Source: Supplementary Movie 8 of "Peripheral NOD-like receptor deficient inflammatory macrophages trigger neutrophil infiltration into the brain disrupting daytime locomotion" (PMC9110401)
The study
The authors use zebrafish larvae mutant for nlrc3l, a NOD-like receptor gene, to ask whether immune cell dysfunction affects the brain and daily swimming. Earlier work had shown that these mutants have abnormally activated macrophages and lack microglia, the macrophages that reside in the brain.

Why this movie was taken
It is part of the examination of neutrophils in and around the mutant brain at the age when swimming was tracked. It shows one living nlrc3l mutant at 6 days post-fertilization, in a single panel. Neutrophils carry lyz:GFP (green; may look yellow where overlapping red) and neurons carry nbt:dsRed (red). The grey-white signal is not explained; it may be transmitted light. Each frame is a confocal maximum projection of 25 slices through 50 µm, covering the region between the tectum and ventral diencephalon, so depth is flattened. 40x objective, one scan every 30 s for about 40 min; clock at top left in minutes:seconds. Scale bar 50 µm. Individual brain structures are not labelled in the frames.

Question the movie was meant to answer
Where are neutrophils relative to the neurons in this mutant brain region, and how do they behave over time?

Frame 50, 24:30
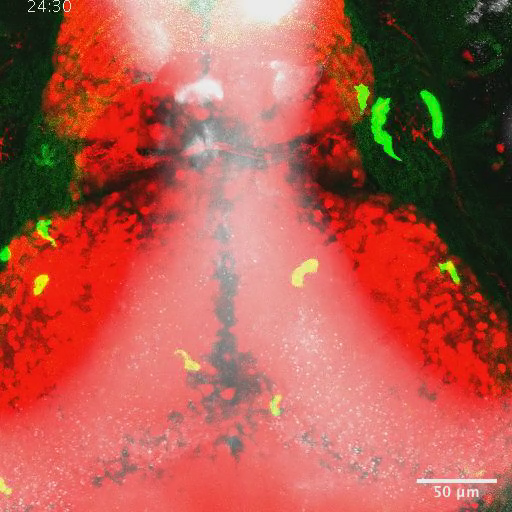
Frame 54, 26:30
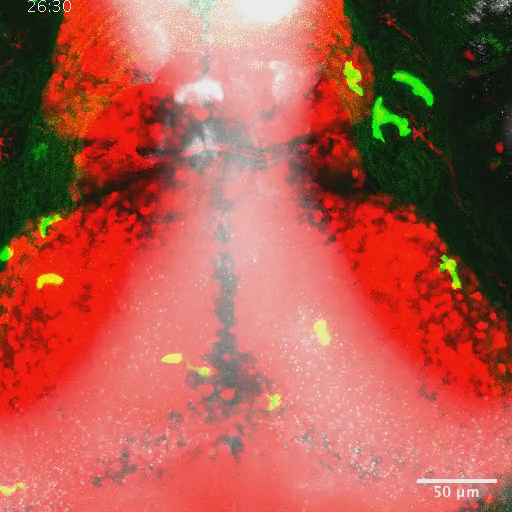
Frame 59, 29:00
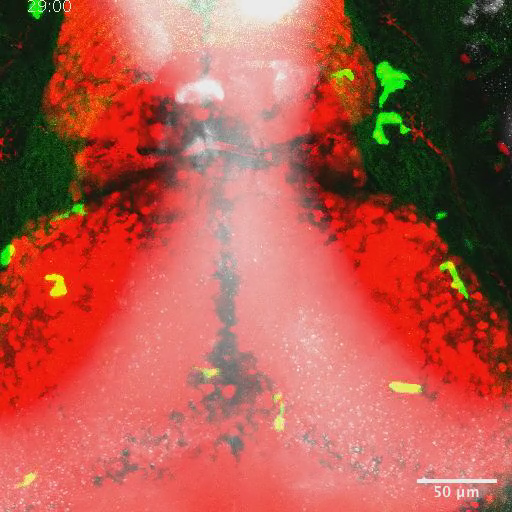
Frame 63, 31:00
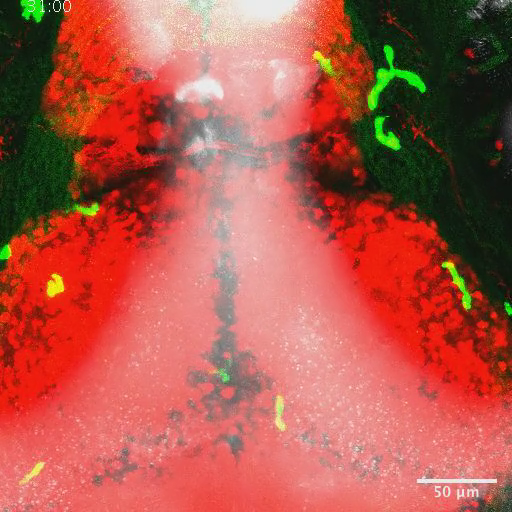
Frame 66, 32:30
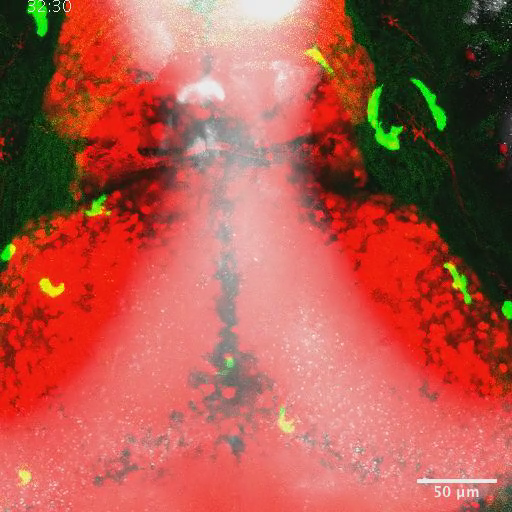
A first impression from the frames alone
Neutrophils bend into arcs around a round, unlabelled territory that contains the nerve ending, possibly a neuromast. Seen: at 24:30 two curved neutrophils flank the nerve branches like brackets. The upper cell then bends over the top (26:30-27:30), one cell holds a C shape (28:30-31:00), and at 32:00-32:30 three outlines trace most of a ring roughly 40 µm across. The inside of the ring stays largely free of lyz:GFP apart from short probes. Known: in other zebrafish work, lateral line afferents branch under neuromasts, supraorbital neuromasts lie between eye and forebrain, and neutrophils go to damaged neuromast hair cells. Inference: the cells may be following the edge of a solid organ such as a neuromast. That would explain the arcs, the repeated probes and the curved routes better than attraction to a bare nerve. The notes described each cell separately and missed the shared geometry.

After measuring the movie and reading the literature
Neutrophils curve around a probable skin sense organ
In one inflamed zebrafish mutant, three immune cells beside the forebrain bend for about nine minutes along the rim of a roughly 40 µm round area that holds a branched nerve ending, probably a water-flow sense organ, but at other times one of them sits inside it.

Two tests that would settle this cannot be run here: a label for the sense organ, and single slices for depth. A third, sibling films at 40x, does not exist among the paper's movies. What follows concerns three cells in one fish.

Beside the forebrain, outside the brain, a dsRed fibre ends in a tuft of fine branches. Between 24:30 and 33:00 the three neutrophils next to it, three of three, bend around it. Their outlines cover 86% of the directions around a circle about 38 µm across, and 72% in two consecutive frames. In that window the ring exceeds all 60 random rotations of the cell tracks. Allowing for choice of window the result weakens to p = 0.03, and the highest score falls earlier, in frames 13-30, where a parked cell contributes; the score is not specific to clean rings.

The free interior belongs to that window. For most of the first 17 minutes a rounded neutrophil sat over the inner nerve tips, and after 33:30 one pushed back in; over the film 55% of the arbor is covered at some time. Skirting, probing and parking describe the behaviour better than exclusion. The ring is also off-centre from the arbor.

The best support for a sense organ is on the other side. At the left frame edge, mirrored across the midline to within a few pixels in x though about 15 px further back, is a second dark disc with cup-like dsRed terminals around dark round bodies. A dim neutrophil arches over it in frames 1-3 and another curves along its lower edge in frames 40-44: two partial arcs, no full ring. Paired, basket-like endings between eye and forebrain fit supraorbital neuromasts. That identity is inferred. That the organ's edge guides the cells is a further, untested step.

The source paper does not mention neuromasts. It counts peripheral neutrophils, shows these cells unmarked in Fig. 7d, and Supplementary Fig. 10 adds only whole-head counts. None of four other movies opened is a fair test.

The behaviour has precedent. Neutrophil-lineage cells patrol copper-damaged neuromasts for hours and occasionally visit intact ones; macrophages wait at the rim of intact ones. What remains new is the setting: probable head neuromasts, no experimental damage, an inflamed mutant. Whether mutants do this more than siblings is unknown. A hair-cell dye, single slices and sibling films would decide it.

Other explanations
Milling around the organ without edge-following, about 25%. For: cell parked inside for about 17 min, probes, interior visited over the film. Against: curved outlines tangential to the fitted ring in frames 50-67.
Chance alignment of three bendy motile cells, about 20%. For: three cells, window chosen afterwards, corrected p only 0.03. Against: a check null, left-side arcs.
Ring only in projection, about 15%. For: 50 µm maximum projection. Against: the three cells touch and look equally sharp. The published diencephalic slice lacks both these cells and the fibre, so they lie at another level from that slice; a shared plane is not shown.
Attraction to a bare skin nerve ending, about 10%. For: the cell parked on the tips. Against: arcs centre off the arbor; cup-like terminals around dark bodies on the left.
Another edge (vessel loop, eye rim, forebrain wall), about 15%. For: the inner arc runs along the forebrain edge. Against: the outer and upper arcs follow no visible boundary.
Imaging artefact: under 2%.
These overlap and need not sum to one.

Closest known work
Nearest: PMC3022775 (opened). Neutrophil-lineage cells in larvae gather around copper-damaged trunk neuromasts and keep up "a circulatory patrolling movement" for 2-3 h; in untreated fish they patrol there only occasionally. Same: neutrophils circling and entering a neuromast. Differs: induced damage, trunk line, 56 hpf, normal fish. Left as new: a probable head neuromast, no experimental damage, 6 dpf nlrc3l mutant, and arc-shaped cells outlining the rim; in one fish.
PMC7820375 (opened) and PMC8555980 (opened): 1-2 macrophages sit within 25 µm of uninjured neuromasts; in controls they stay outside the sensory region and enter after damage. Same: leukocyte at the rim. Differs: macrophages, fixed tissue.
PMC11844535, PMC12824826 (not opened): development and innervation of head lateral lines.
Source PMC9110401 (opened): same movie, not described.

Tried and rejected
Raw-occupancy circle fit was dominated by the parked cell (16 px radius at 389,122) and was replaced by capped occupancy with a rotation null. Window-corrected null: significant at 0.03, but the best window was 13-30, not the reported one. Circle fits to the dim left arcs gave 3-6 µm radii, dominated by cell thickness; not used as organ size, so they do not confirm a 19 µm rim on the left. Wild-type Movie 5: unlabelled patches in the skin reporter could not be assigned to neuromasts. Movie 9 arcs near the ear region are too coarse and unlabelled to count.

